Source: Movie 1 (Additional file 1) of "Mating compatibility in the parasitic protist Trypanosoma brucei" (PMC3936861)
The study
The authors cross red and green fluorescent clones of Trypanosoma brucei in tsetse flies and genotype the progeny. They also mix trypanosomes taken from fly salivary glands and watch individual gametes (haploid cells with a compact, pear-shaped body and a long flagellum), to study what determines mating compatibility.

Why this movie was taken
It is from an intraclonal mixing experiment, in which both partners are the same strain, 1738, one expressing RFP (red) and the other GFP (green). Salivary glands were dissected from separately infected flies, and the released trypanosomes were mixed in medium and viewed live in a microslide capillary tube. Yellow cells would indicate mixing of red and green cytoplasm. A single field is shown in successive modes: phase contrast, then green and red fluorescence separately, then briefly Hoechst (nuclei and kinetoplasts, the mitochondrial DNA). The exact frames where the modes change are not stated. Frame interval, duration and scale are not given; no clock or scale bar is visible in the first and last frames.

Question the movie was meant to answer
How do red and green trypanosomes of the same clone behave towards each other when mixed, and how are the two fluorescent colours distributed between the cells?

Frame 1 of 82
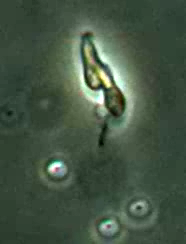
Trypanosoma brucei completes its sexual cycle in the tsetse fly's salivary glands, where epimastigotes attached to the epithelium multiply and some cells enter meiosis, yielding haploid gametes with a pear-shaped body and a long flagellum. In other live mixing work, gametes entwine their flagella, adhere and fuse, pooling cytoplasm. Here both partners are strain 1738, differing only in carrying GFP or RFP, so the reporters mark each cell's origin, and a cell with both would indicate cytoplasmic exchange. The experiment probes whether cells of one clone, presumably sharing any mating-type determinants, still interact and fuse.

At this moment at least two trypanosome bodies appear to be in intimate contact: two blunt, rounded ends lie staggered and point the same way, while the bodies narrow and merge into one tapering outline. The swollen ends fit the gamete shape, but a dividing cell or simple overlap could look similar. A thin dark process beyond the lower body is probably part of a flagellum, though its attachment is not resolved. Phase contrast shows refractive outlines, so tints inside the bodies cannot be read as GFP or RFP, and whether the membranes have fused remains open. The separate round, refractile bodies are unidentified, perhaps gland debris or rounded cells.

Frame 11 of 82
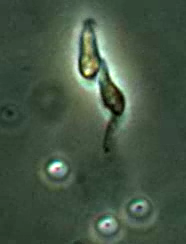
The two trypanosomes slide lengthwise along each other until they lie side by side rather than crossing, so the merged outline I described earlier was mostly two overlapping cells rather than one shared body. They hold position at first; then the upper cell shifts away by roughly a fifth of a body length while the lower cell's rounded end stays put and its narrow neck emerges from beneath its partner. By now each has its own tapered body with a rounded end, and about the narrow third of the lower cell still lies against its partner's rounded end. The round bodies nearby stay put, so bulk flow of medium is unlikely; flagellar beating probably drives the movement, although no complete flagellum is resolved.

Sliding past each other argues against broad cytoplasmic fusion along the flanks, but the remaining contact could be adhesion, entwined flagella, a narrow bridge or simple proximity. The dark process swings and now appears continuous with the lower cell's rounded end; it could be a flagellum folded back beneath the body, or part of another cell.

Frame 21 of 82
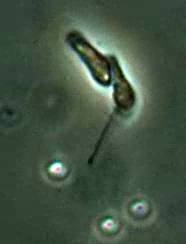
The two trypanosomes now behave as a linked pair. After a fairly quiet stretch, the upper cell pivots by about 35 degrees, its far end swinging outward, while the lower cell's narrow tip stays beside its partner's rounded end. The contact region shifts sideways with both bodies, whereas the round bodies nearby stay in place. That weakens simple proximity and favours a physical link, probably adhering membranes or entangled flagella. Each cell keeps its own outline, so there is no visible sign of fusion, although a narrow cytoplasmic bridge could escape phase contrast.

The process at the lower cell's rounded end swings and straightens into a thin, whip-like filament, strengthening the case for a free flagellum. It looks longer probably because it straightens and comes into focus: the focal plane shifts partway through and then returns, changing the round bodies together and blurring the lower cell meanwhile. Growth this quick is unlikely. Its beating could help swing the pair, but its root, and hence which cell owns it, remains unresolved.

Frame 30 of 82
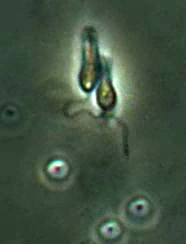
The two trypanosomes stay linked and swing back into near-parallel alignment, their rounded ends staggered and pointing the same way. The process first bends and folds back against the lower cell; then a looped filament and a separate free stretch of filament appear, one on each side of its rounded end. The loop briefly seems to run up to the upper cell's rounded end, so that cell may own at least part of it, and my leaning toward a single process belonging to the lower cell now looks too simple.

Because the filaments converge beside the lower cell, the flagella are probably entwined there, as in other mixing work, though one long looping flagellum could look similar. Their bending probably reorients the pair. The bodies overlap more, then separate into two pear-shaped outlines with the lower cell's narrow neck alongside its partner. The brief flare at their junction probably reflects refractive overlap or body rolling. Nothing here shows that cytoplasm has mixed.

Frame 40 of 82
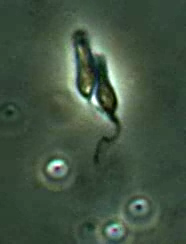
The pair stays joined while its free ends move: the rounded ends splay apart with the narrower parts of the bodies still touching, then swing back almost parallel. This scissor-like motion suggests a hold along the flanks or narrow ends, probably by adhesion, as well as any hold through the flagella.

Each trypanosome now appears to carry its own flagellum. While the bodies are splayed, a small loop hangs from the upper cell's rounded end as a separate filament extends from the lower cell's, so the single looping flagellum I allowed for earlier is less likely. As the bodies realign the loop disappears, and a fine strand then runs from the upper cell's rounded end to the base of the lower cell's filament, which bends into a dark S-shaped wave. The flagella are probably re-entwining there, and their beating probably draws the rounded ends together. Daughters late in division could look similar. Both outlines remain distinct, and phase contrast still cannot show whether cytoplasm is shared.

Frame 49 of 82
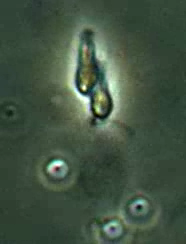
The paired trypanosomes hold their alignment for most of this interval, then the lower cell rolls and its rounded end draws in beneath its partner's, closing the gap between them. Flagellar bending probably drives this: the free flagellum keeps its S-shaped wave at first, then curls into a hook just before the bodies shift. Its base also moves from the far side of the lower cell's rounded end to the side facing the partner, as expected if the cell is turning on its long axis.

By the end only a dark stub and a faint curved strand remain, so the flagellum has probably swung out of focus rather than been shed or shortened. The fine strand from the upper cell briefly loops, reappears, then is lost as the gap narrows. This is compatible with entwined flagella pulling the cells together, but their crossing is unresolved. The lower body's brighter interior probably reflects rolling or focus, not GFP or RFP. Both cells keep separate outlines, so closer contact is still not evidence of fusion.

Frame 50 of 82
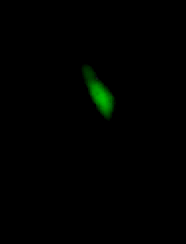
The GFP reporter now shows that at least one member of the pair comes from the GFP-expressing line. GFP fills a single tapered body about the length of one trypanosome, roughly two-thirds the length of the whole pair. Which cell it is stays open: its bright, broad part lies where the lower cell's rounded end was, but the body leans nearly 30 degrees away from that cell's axis and its narrow end crosses where the upper cell's rounded half lay. The pair must therefore have turned or shifted at the switch to fluorescence. The dimmer extension is probably the cell's narrow neck, where there is less cytoplasm to fluoresce, although a weakly labelled part of the partner could look similar.

Confinement of GFP to one body argues against free mixing of cytoplasm and weakens the late-division alternative, since sister daughters should both inherit GFP. A small transfer could be too faint to see. The round bodies also lack detectable GFP. Whether the partner carries RFP, and whether the GFP cell contains any, awaits the RFP view.

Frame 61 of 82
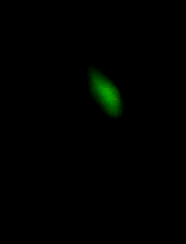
The GFP-expressing trypanosome is still moving and keeps its GFP to itself. Its body swings through about 30 degrees until the long axis is nearly upright, then swings back to roughly its starting tilt, a little displaced. This resembles the pivoting seen in phase contrast, so flagellar beating probably still drives it, although neither flagellum nor partner is visible here and continued attachment cannot be confirmed.

The dim extension moves with the broad part and by the end grades smoothly into it, which supports its being this cell's own narrow neck rather than a weakly labelled partner. Slow changes in its outline probably reflect rolling or tilting through focus, but the abrupt brightening every fifth frame, undone one frame later, comes from the recording and says nothing about GFP content. Between these flashes GFP dims only slightly, perhaps by bleaching. No second body gains detectable GFP in this interval, so the movie shows no sign of progressive cytoplasmic transfer to the partner. The off-colour core during one of the flashes lasts a single frame and is not evidence of RFP.

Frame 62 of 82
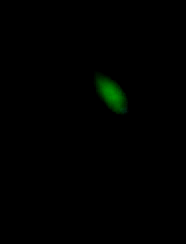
The GFP-expressing trypanosome keeps moving, and its GFP stays within one body. Over this single step the cell shifts sideways by about a quarter of its width and leans about 6 degrees further over, probably still driven by flagellar beating. Its outline also appears shorter, mostly at the narrow end, but real contraction is unlikely because a microtubule corset under the membrane keeps the trypanosome body fairly stiff. The previous frame was one of the recurrent bright ones, which made more of the dim narrow neck visible, so the shrinkage is mainly a return to the usual brightness, perhaps with some tilting out of focus.

The accompanying drop in signal has the same explanation. Loss of GFP into a partner is not indicated, since no second body becomes detectable. The faint off-colour fleck at the rounded end is too small and brief to read as Hoechst-stained DNA. Whether the partner is still attached, and whether it carries RFP, remains unanswered in this view.

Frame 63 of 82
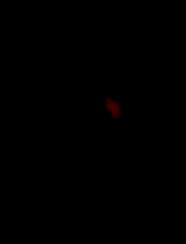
The RFP view now shows RFP in one compact patch right beside where the GFP cell was, so the pair is probably a mixed one, with one partner from each line of the same clone. The RFP patch is dim and irregular, about half the length of the GFP body. It overlaps the GFP cell's rounded half but extends past its flank, and no RFP is detectable along the GFP cell's narrow end. That offset favours a separate RFP partner lying against the GFP cell over RFP filling a shared cytoplasm.

The case is not settled, because the two reporters are seen one after the other in moving cells. The GFP cell could have shifted during the switch and contain some RFP, or GFP light could be leaking into this view. The small, notched shape probably shows only the thickest or best-focused part of a weakly labelled cell, and the first frame after a switch may be incomplete. Which member of the phase-contrast pair carries RFP is also uncertain, as it is for GFP.

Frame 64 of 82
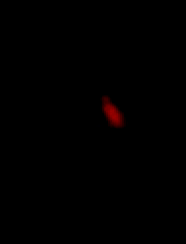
RFP now fills one tapered trypanosome body, with a bright, broad end grading into a short, dim, narrow end, much like the shape the GFP cell showed. The compact, notched patch I described a frame ago was therefore an incomplete view of this cell. Its narrow end has hardly moved, while signal now reaches further at the broad end. The abrupt brightening is far too fast for new RFP to be made and mature, and transfer from a partner is unlikely because no other body dims. The switch between views settling, perhaps with some tilting into focus, is more likely.

No second RFP body is detectable, so neither reporter appears spread across both cells, which argues against broad cytoplasmic mixing. This fits a GFP cell paired with an RFP partner. However, the similar shape keeps open a single cell carrying both reporters, or GFP leaking into this view, because the cells were not imaged in both channels at once.

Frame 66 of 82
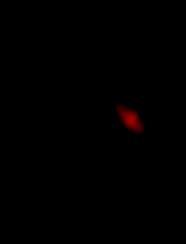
The RFP-positive trypanosome is now being displaced quickly, and its RFP stays within one body. It moves about half its visible length over two steps, first almost purely sideways and then along its long axis with the formerly broad end leading, leaning over more as it goes. Flagellar beating, its own or a still-attached partner's, probably drives this, but bulk flow cannot be excluded because the round bodies are invisible here.

Midway, the cell looks short, rounded and dimmer without its narrow end. It then regains a dim, tapering tip and a bright middle, so it probably tipped through focus or rolled; RFP loss or transfer would not reverse so quickly. The brief off-colour streak along one flank is too transient to count as GFP or Hoechst-stained DNA.

No second RFP body appears. However, movement this large makes the small GFP–RFP offset I relied on earlier weak evidence for two separate partners, so one cell carrying both reporters remains possible.

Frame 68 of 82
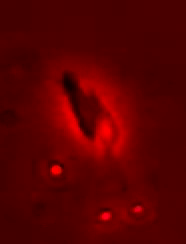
Two trypanosomes are again lying side by side, so the pair has probably stayed together through the fluorescence views. RFP remains in one tapered body, which barely moves, until transmitted light returns and reveals one dark, slender cell with a second, less distinct body along its flank. The overall tint comes from viewing phase contrast through the red filter, so brightness here does not by itself report RFP. The RFP signal had been far too small to span both cells, which again argues against broad cytoplasmic mixing. It lay on the second body's side but almost clear of both outlines, so the pair must have moved at the switch, and position alone only hints that the second cell is the RFP partner.

A thin curved line arches from the second body around a bright area; it could be a bending flagellum, or the edge of a rounded end whose interior looks bright. Flagellar entwining is therefore unresolved. Since the views were sequential, a single cell carrying both reporters beside an unlabelled partner is still not excluded.

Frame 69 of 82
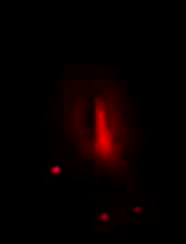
The RFP-positive trypanosome now appears directly beside a partner that lacks detectable RFP, the clearest sign yet that two cells are present and their cytoplasm has not broadly mixed. As the transmitted light is turned down, RFP fills one tapered body, broad at one end and narrow at the other, while a dark, slender strip with a faint halo runs along its flank. The strip is probably the partner's shadow, though residue from the previous image could contribute. Strip and RFP body both lie more upright than the pair did a frame ago, so the cells probably pivoted together, while the round bodies stayed put.

The RFP body occupies the second cell's place, supporting that assignment. Its broad end overlaps the earlier bright area, so the arching line was more likely the edge of this rounded end than a flagellum, and some of that brightness may have been RFP after all. Whether the dark partner carries GFP, and whether a little RFP has crossed, cannot be judged here.

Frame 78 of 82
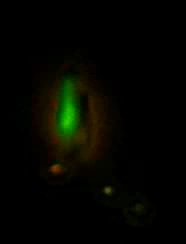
The pair is now clearly one RFP cell and one GFP cell held side by side, with no sign of broad cytoplasmic mixing. First the RFP trypanosome lies against a dark, pear-shaped partner without detectable RFP; then GFP fills the cell on the partner's side, and its neighbour on the RFP side is the dark silhouette. This reciprocal pattern makes my earlier alternative, one cell carrying both reporters, very unlikely, though slight transfer could escape detection. The GFP cell's narrow end projects beyond its partner's, as the upper cell's did in phase contrast, so the upper cell is probably the GFP partner and the lower one the RFP partner.

The GFP body then looks partly yellow for four frames before appearing green again beside a faint dark strip. True mixing would not reverse so quickly. The yellow turns and shifts with the GFP body and is strongest where GFP is brightest, so it is not simply an RFP image left in place. It could be a recording effect in a very bright cell, colour carried over from the RFP view, or the RFP partner rolling over or under the GFP cell, whose separate outline is hard to find in these frames.

The pair pivots repeatedly through wide angles, up to about 60 degrees from upright, yet the cells are side by side at the end, which supports adhesion or entwined flagella. A thin process trails from the non-GFP cell's rounded end, probably a flagellum. The final GFP dimming probably reflects focus, exposure or bleaching.

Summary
Two trypanosomes of one clone stay together as a pair while keeping separate bodies. The real frame interval is unknown, so times are frame numbers. In phase contrast (frames 1–49) the cells slide lengthwise, pivot, splay and realign, usually with their rounded ends pointing the same way. The filament at the lower cell's rounded end swings, folds and bends into an S-shaped wave by frame 40, and the upper cell also appears to carry a flagellum. Flagellar beating probably drives the motion, while adhesion or entwined flagella probably hold the pair.

GFP then fills one tapered body (frames 50–62) and RFP one tapered body (63–67). Later views (68–78) show the RFP cell beside a partner without detectable RFP, then the GFP cell beside a dark neighbour; the stagger of the cells suggests that the upper cell carries GFP and the lower one RFP. Yellow in the GFP cell (74–77) did not persist and tracked the brightest GFP, so it was probably a recording effect or overlap of the two cells. GFP also flashed brighter at frames 51, 56 and 61, which is not biological. Hoechst-stained DNA appears in frames 79–82 as at least three, possibly four or five, spots within about one body length, as nuclei and kinetoplasts of two adjacent cells would give, but they cannot be assigned to cells or organelles. No fusion is visible.

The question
Largely, for one pair. The movie shows that GFP and RFP trypanosomes of the same clone can associate closely and move as a linked pair (frames 11–49, 68–73 and 78). The reporters stay largely apart: GFP occupies one body in frames 50–62 and RFP one in 63–67, while the side-by-side views in 69–73 and 78 are the best evidence for one cell of each kind. No lasting yellow cell appears, so broad cytoplasmic mixing is not supported. Slight transfer, or fusion after filming, cannot be excluded because the reporters were seen sequentially. One pair cannot show how often this happens, and the DNA spots do not settle whether both cells are gametes.

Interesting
First, contact persists without lasting reporter exchange. Attachment and fusion may be separate steps, with a same-clone pair stopping between them, or the pair may simply be early. A complete block is unlikely: when flies carried both colours of strain 1738 in their salivary glands, three of seven also had a few yellow cells (PMC2758857). I am fairly sure of the contact but unsure of any block. In other work, flagellar membranes can also fuse and exchange proteins without cell fusion (PMC4870996), so yellow alone would not prove mating. Simultaneous two-channel imaging of intraclonal and compatible pairs, followed for longer, would test this.

Second, the cells repeatedly splay at their rounded ends while their narrower parts touch, then realign. This could reflect adhesion along the flanks as well as through the flagella. Confidence is moderate; focal-plane overlap could mislead. Fast three-dimensional imaging with membrane and flagellar markers, or electron microscopy of fixed pairs, would locate the contacts.

Third, the rounded ends draw together as filaments converge (frames 36–49), so flagellar bending may bring partners into alignment as well as move them. Confidence is low because the crossings are unresolved. High-speed imaging with labelled flagella, and mixing cells impaired in flagellar motility, would test this.

